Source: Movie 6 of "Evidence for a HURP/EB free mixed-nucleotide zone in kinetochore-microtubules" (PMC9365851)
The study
The authors use live imaging, purified proteins and modelling to study how the microtubule-associated protein HURP is distributed on kinetochore-fibres (K-fibres, the microtubule bundles attached to kinetochores) while sister kinetochores oscillate in metaphase.

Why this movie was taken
To view HURP together with EB3 in a living human hTERT-RPE1 cell, with no drug treatment mentioned. Green is endogenously tagged EGFP-HURP; magenta is overexpressed EB3-tdTomato, used as a marker of GTP-tubulin at growing microtubule ends; yellow is HaloTag-CENP-A, marking kinetochores. Spinning disk microscopy, one image every 2 s for 2 min, in a single plane or three planes 0.5 µm apart (which is not stated). The file opens with one three-colour panel and ends with two panels: HURP with CENP-A (left) and HURP with EB3 (right). The sequence probably plays once per layout; check the printed clock. White arrows appear in the final layout; their meaning here is not stated. Scale bar 5 µm.

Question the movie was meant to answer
Where are HURP and EB3 located relative to each other and to the kinetochores, and does this change over time?

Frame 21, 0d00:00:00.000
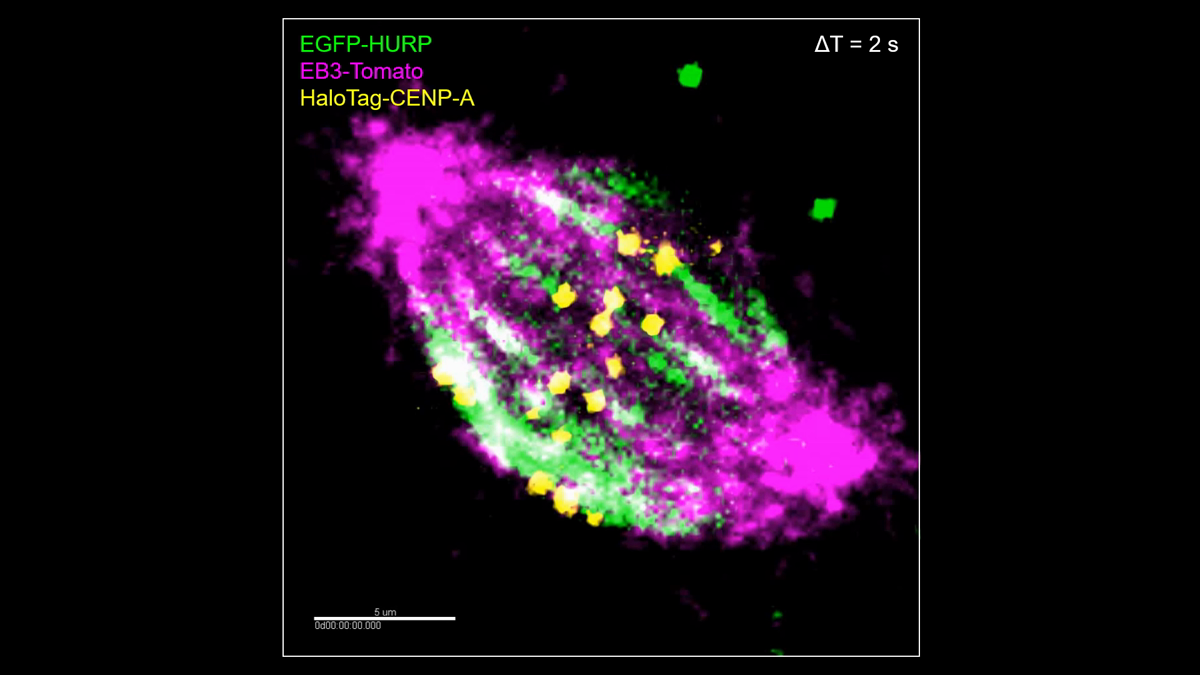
This metaphase cell holds its chromosomes between two spindle poles, and HURP marks only part of the K-fibres that connect them to the poles. CENP-A marks the centromeric chromatin beneath each kinetochore, so two neighbouring spots along the spindle axis are probably sisters. In metaphase cells generally, sisters oscillate together: the leading sister's K-fibre shortens at its plus end while the trailing sister's grows. EB3 prefers the GTP-tubulin-rich region behind growing ends, and HURP is known from other work to bind and stabilise K-fibres near chromosomes. Filming both asks whether HURP's zone follows, overlaps or avoids newly added tubulin as growth switches sides.

Here the spindle is bipolar, with CENP-A spots scattered around its middle. HURP forms stripes on the poleward side of many kinetochores and fades before the poles. One stripe reaches almost to its CENP-A spot with little EB3 along it; others overlap EB3, especially farther poleward. EB3 is strongest at the poles, where many microtubules start growing, and also fills the spindle body. Because it is overexpressed and non-kinetochore microtubules crowd the same space, overlap does not prove that both proteins share a microtubule. One frame cannot show which K-fibres are growing.

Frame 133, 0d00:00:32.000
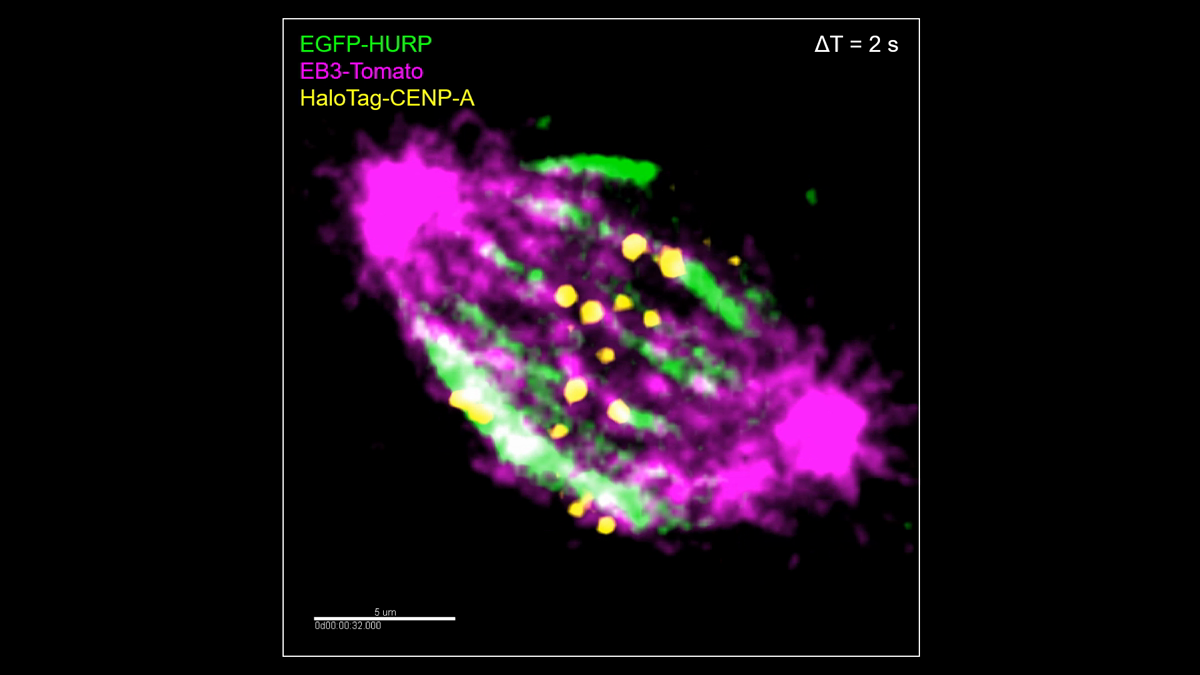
The spindle stays in metaphase, and two neighbouring sister pairs reverse while a third runs toward the right-hand pole, so oscillation is under way but not synchronised. The central pair first travels about 0.8 µm toward the left-hand pole with HURP against its leading sister. At about 22–28 s that sister backs off, spacing falls from about 1.6 to 1.0 µm, and the pair starts back, as expected when the leading K-fibre switches to growth before its partner shortens. A HURP-poor stretch of up to 1 µm opens behind the sister that had touched HURP. During the leftward run EB3 gathers within about half a micrometre of the trailing right sister, well ahead of the HURP farther along that fibre, which fits growth at that kinetochore. The smaller neighbouring pair, which had been moving rightward, likewise collapses from about 1.9 to 1.1 µm and turns back.

The pair just below the spindle's middle shifts roughly half a micrometre toward the right-hand pole and stretches. Its leading spot nearly abuts a short HURP stripe, which fits K-fibre shortening back to HURP-bearing lattice, although EB3 overlaps that stripe and changing focus could narrow the gap.

HURP on the upper pair's right-hand K-fibre remains close to its CENP-A spot. A HURP-rich bundle becomes distinct along the upper edge, perhaps by moving into focus. The lower bundles still carry both signals, so any exclusion is not spindle-wide.

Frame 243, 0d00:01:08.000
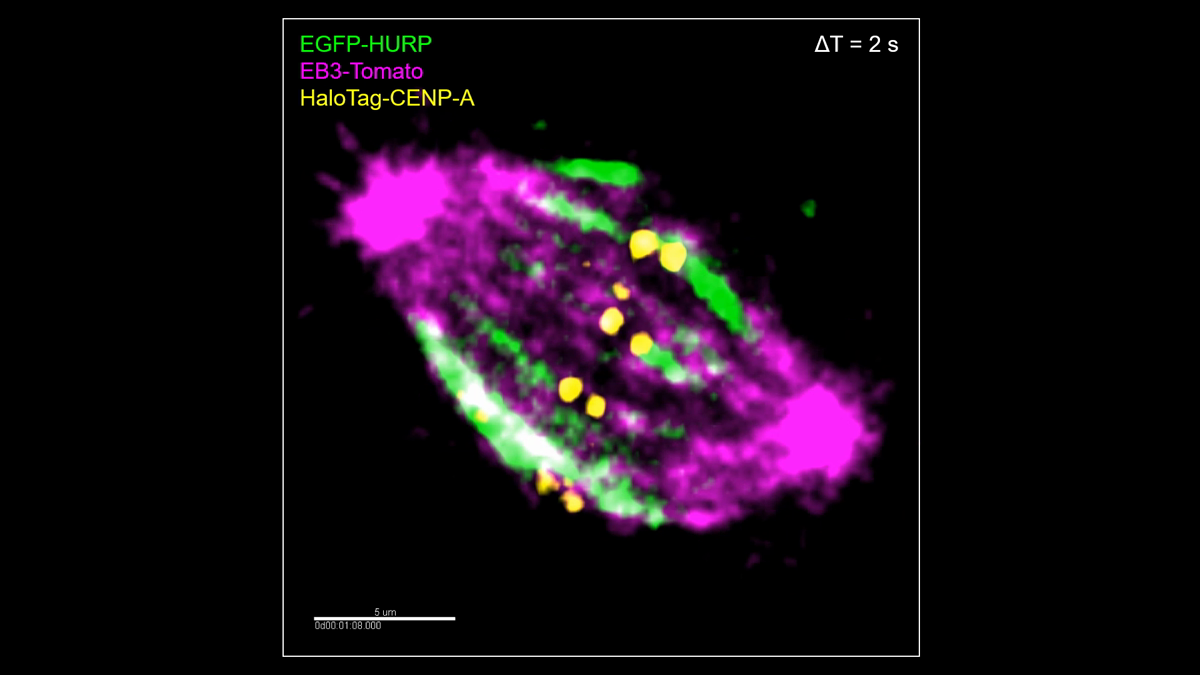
Sister pairs now sit at different phases of oscillation, and HURP's gap from the kinetochore differs accordingly. The central pair travels about 2 µm toward the right-hand pole, too far for spindle drift, while the smaller pair beside it drifts more than 1 µm the opposite way. The central pair's leading CENP-A spot reaches a HURP stripe and stays against it, while its trailing side is HURP-poor for more than 2 µm. EB3 differs too: in most time points it peaks within about half a micrometre of the trailing sister, with no such peak beside the leading one. The simplest reading is that the leading K-fibre depolymerises back to HURP-bearing lattice, while the trailing fibre adds new lattice that carries EB3 near the kinetochore and that HURP has not yet occupied.

The lower pair supports this by stopping. Its formerly leading sister backs off its HURP stripe, opening a gap where EB3 appears, and sister spacing falls from about 1.7 to 1.1 µm, as expected when a leading K-fibre switches to growth and centromere tension relaxes. The remaining HURP there also fades, so focus may contribute.

The upper pair keeps HURP against its right-hand sister. The lower edge bundles still overlap EB3, perhaps because many microtubules are superimposed.

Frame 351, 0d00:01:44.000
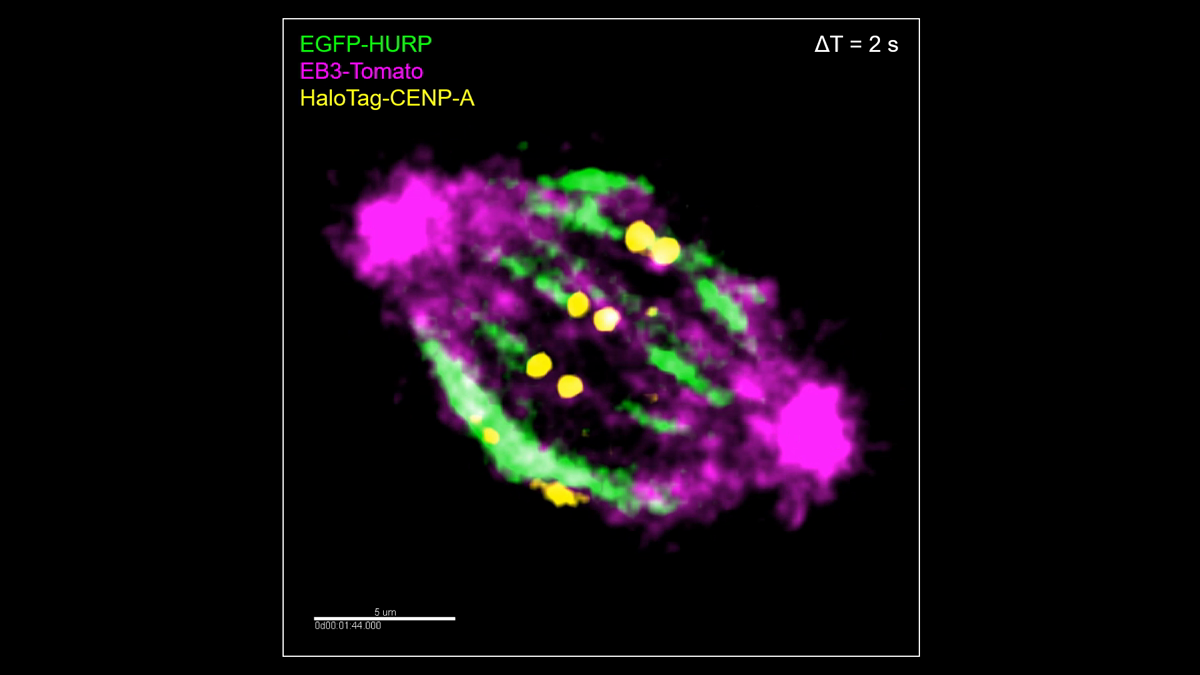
The central pair has reversed, and its right-hand K-fibre shows both proteins on the two sides of the switch. The sister that had abutted the HURP stripe backs off, and sister spacing first collapses from about 1.3 to 0.7 µm, probably as the leading fibre starts growing before its partner shortens. The pair then moves about 1.5 µm toward the left-hand pole and partly re-stretches. The stripe stays behind, leaving about 2 µm of HURP-poor K-fibre. As the right sister turns, EB3 appears within about half a micrometre of it and stays in most later time points, while EB3 beside the left sister, strong during the rightward run, disappears. New lattice inserted at the trailing kinetochore, marked by EB3 and not yet bound by HURP, explains this better than loss of the stripe. The middle of the gap is poor in both proteins.

The lower pair also travels leftward and stretches as its leading sister meets HURP, with a wide gap behind and EB3 again raised at its trailing sister. The upper pair shifts modestly the same way, loosening its long-held HURP contact as EB3 appears beside its trailing sister.

The lower edge bundles still carry both signals, so superimposed microtubules remain a concern there.

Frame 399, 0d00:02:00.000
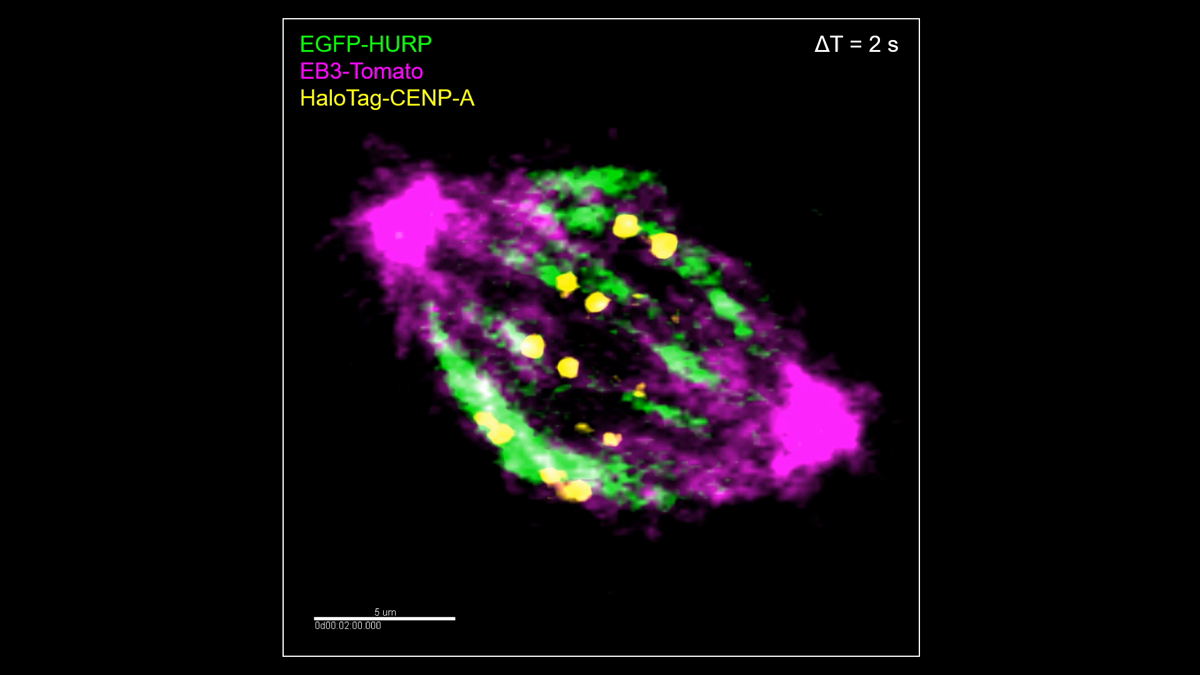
The central and lower pairs keep travelling toward the left-hand pole, so trailing K-fibres keep elongating while their HURP stays behind. In both pairs, the sisters move roughly half to three-quarters of a micrometre, beyond the spindle's slight rotation, and the HURP-poor stretch behind each widens from about 2 to about 2.6 µm. The right-hand stripes hold their places near the pole, which favours tubulin insertion at the kinetochore over loss of HURP. Ahead, each leading sister now sits against HURP, as expected if its fibre shortens into HURP-bearing lattice.

EB3 supports this reading. In most time points it is raised within about half a micrometre of each trailing sister, most consistently in the central pair, and it has no comparable peak beside the leading ones. It falls off well before the HURP stripe begins, so much of each gap is poor in both. EB3 does overlap HURP ahead of the lower pair's leading sister, possibly from neighbouring microtubules.

The upper pair stretches from about 1.0 to 1.4 µm, mainly because its left sister advances, probably as centromere tension builds. Patchy HURP near its right sister makes a clean gap less certain here. CENP-A spots also sharpen within the HURP-rich lower edge, supporting superimposed K-fibres there.

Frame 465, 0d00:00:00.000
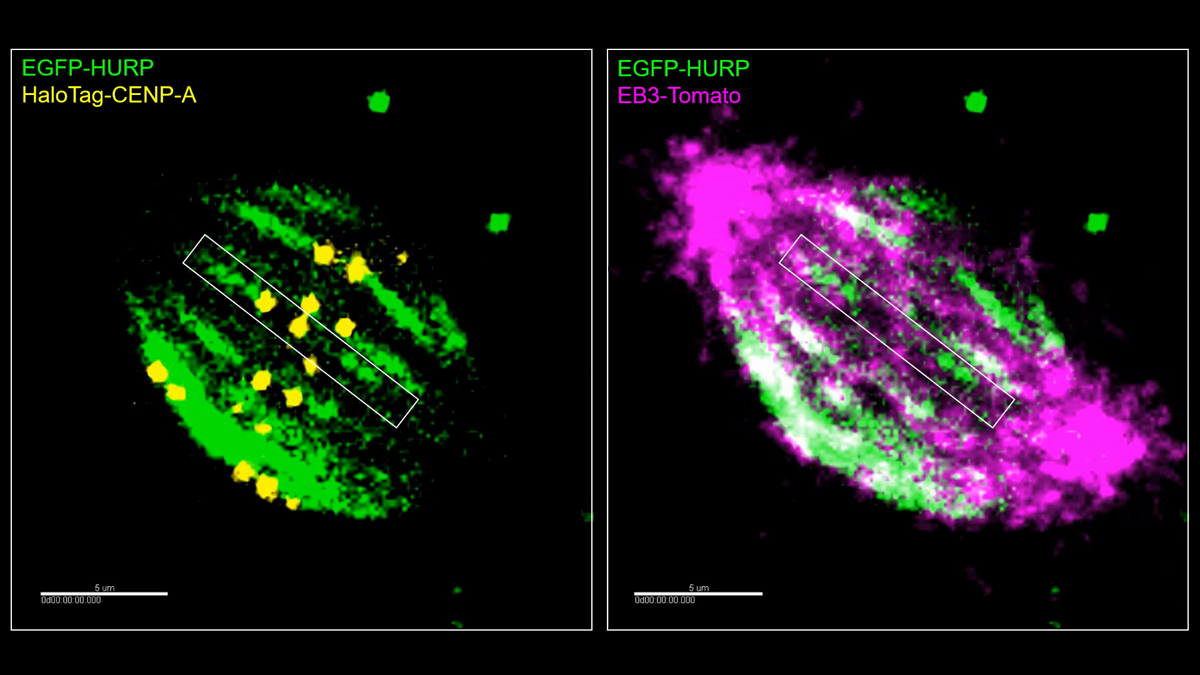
The clock has returned to zero, so the change from the previous frame is a replay of the same metaphase cell, not sudden chromosome movement.

The split view isolates one sister pair, about 1.7 µm apart, whose two K-fibres carry HURP asymmetrically. HURP runs nearly to the left CENP-A spot, whereas roughly 2 µm of HURP-poor K-fibre separates the right spot from its patchy stripe. By the reading built so far, the left sister is leading, or was until recently, and the right fibre has been adding lattice. EB3 is speckled here, but brighter just poleward of the right spot than beside the left one or farther along the gap, as growth at a trailing kinetochore predicts. One noisy time point cannot separate current direction from recent history; the replay can test it.

The upper pair instead has HURP against its right sister, with little EB3 along that stripe, suggesting that pairs in one spindle oscillate independently. The apparently denser HURP and broader EB3 partly reflect different image processing.

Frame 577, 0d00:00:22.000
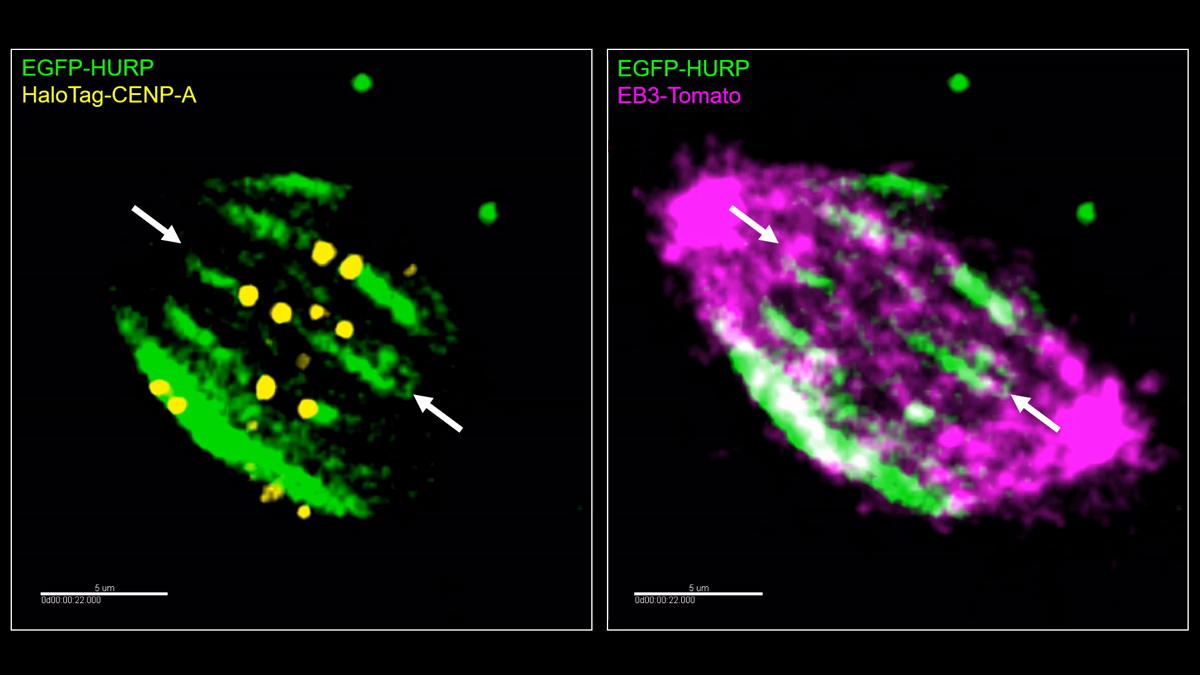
The boxed sister pair, whose K-fibres the arrows flank, moves roughly 0.7–0.9 µm toward the left-hand pole, confirming that its HURP-contacting side leads. The leading CENP-A spot stays close to its HURP stripe, and the stripe's kinetochore end recedes poleward with it. That fits depolymerisation through HURP-bearing lattice, although the stripe's sharper outline partly reflects changed image processing. EB3 is sparse at this end and stronger toward the pole.

The trailing fibre must lengthen, and EB3 stays raised within about half a micrometre of its kinetochore through the run, as expected where tubulin is being added. Its HURP-poor gap does not clearly widen, because weak HURP appears nearer the chromosomes. HURP may be binding lattice as it ages, or the neighbouring pair's fibre may overlap here. That neighbour first moves rightward, then from about 14 s its leading sister backs off and its spacing drops from about 1.9 to 1.2 µm.

The lower pair moves the opposite way to the boxed one and stretches from about 1.4 to 1.8 µm. Its right sister approaches a HURP patch while the HURP-poor region behind its left sister grows and gains EB3 beside that kinetochore, supporting independent oscillation. The upper pair barely moves and keeps HURP against its right sister.

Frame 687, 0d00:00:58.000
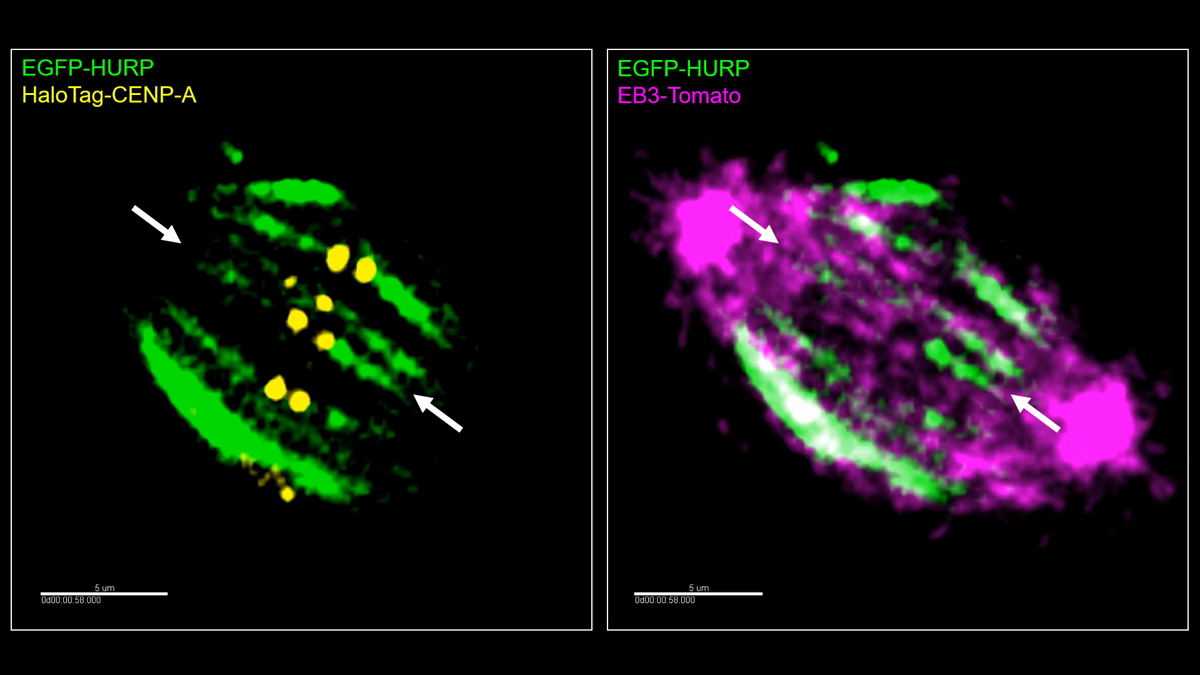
The boxed pair reverses and travels about 2 µm toward the right-hand pole, and its HURP asymmetry flips with it. The formerly leading left sister backs off first, so spacing drops from about 1.5 to 1.0 µm by 28 s and recovers to about 1.4 µm as the pair moves on. This suggests that its K-fibre switched to growth before the partner shortened. The right sister then crosses its HURP-poor gap and meets a stripe already there, as expected for depolymerisation back to HURP-bearing lattice. Behind the left sister, HURP-poor lattice now extends over 2 µm; its old stripe also fades, so HURP loss or defocus may add to new growth. EB3 is patchy from one time point to the next but on average peaks within about half a micrometre of this trailing sister, while it fades beside the right sister as that one takes the lead. The EB3 asymmetry therefore flips too.

The lower pair relaxes from about 1.9 to 1.0 µm, mainly because its right sister retreats from a HURP patch, opening a gap. A fainter pair beside the boxed one drifts more than 1 µm leftward, and a second HURP stripe, perhaps its trailing fibre, becomes distinct. The upper pair advances about half a micrometre rightward, still touching HURP.

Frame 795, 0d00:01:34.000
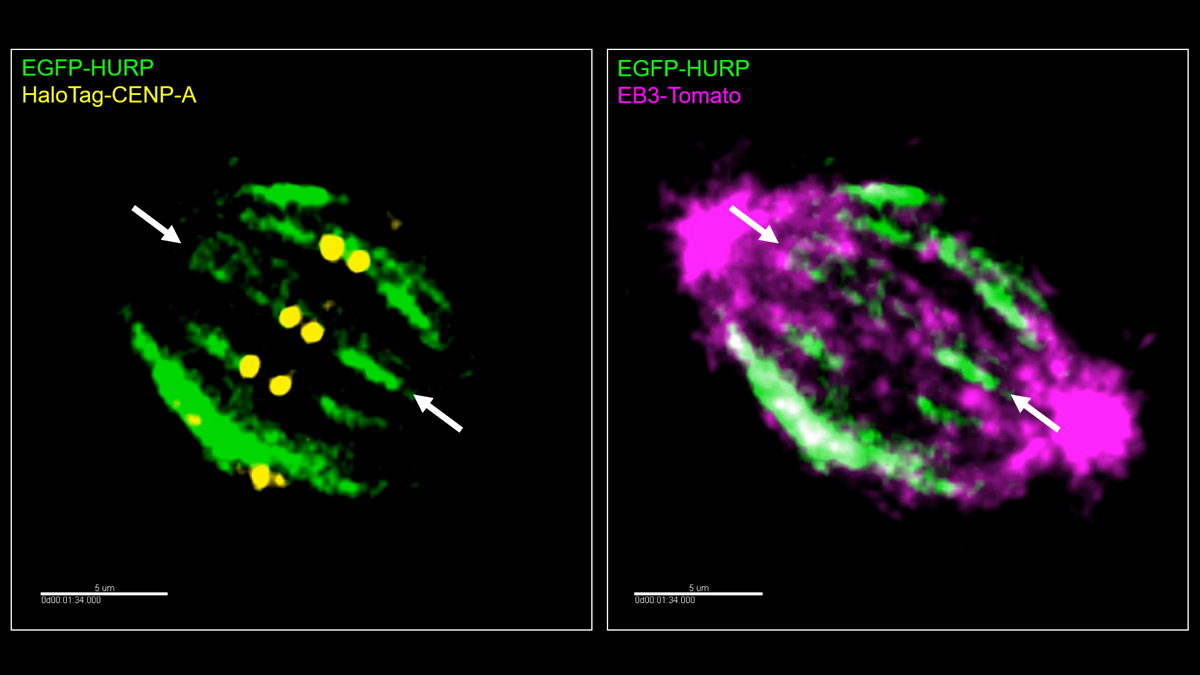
The boxed pair completes its rightward run and reverses again, exposing HURP-poor lattice on the right-hand K-fibre. It first advances about half a micrometre further while HURP's kinetochore end recedes, as expected from depolymerisation through HURP-bearing lattice. From about 74 s the right sister backs off before the left turns, spacing falls from about 1.3 to 0.7 µm, and both then travel leftward. The right stripe stays near its pole, leaving a gap of somewhat over 1 µm. EB3 becomes raised beside the right sister as it turns and drops beside the left one, so the EB3 mark of growth switches sides with direction. This replays the reversal seen earlier, so it is not independent evidence.

The lower pair stays nearly still until about 70 s, then moves leftward by 0.9–1.3 µm, its left sister first, and stretches from about 1.0 to 1.4 µm. Its leading sister nears a HURP patch, and the gap behind its trailing sister widens. The HURP beyond that gap becomes a longer stripe, through recruitment or refocusing. The fainter pair and the second HURP stripe fade together, supporting their association and probable loss of focus.

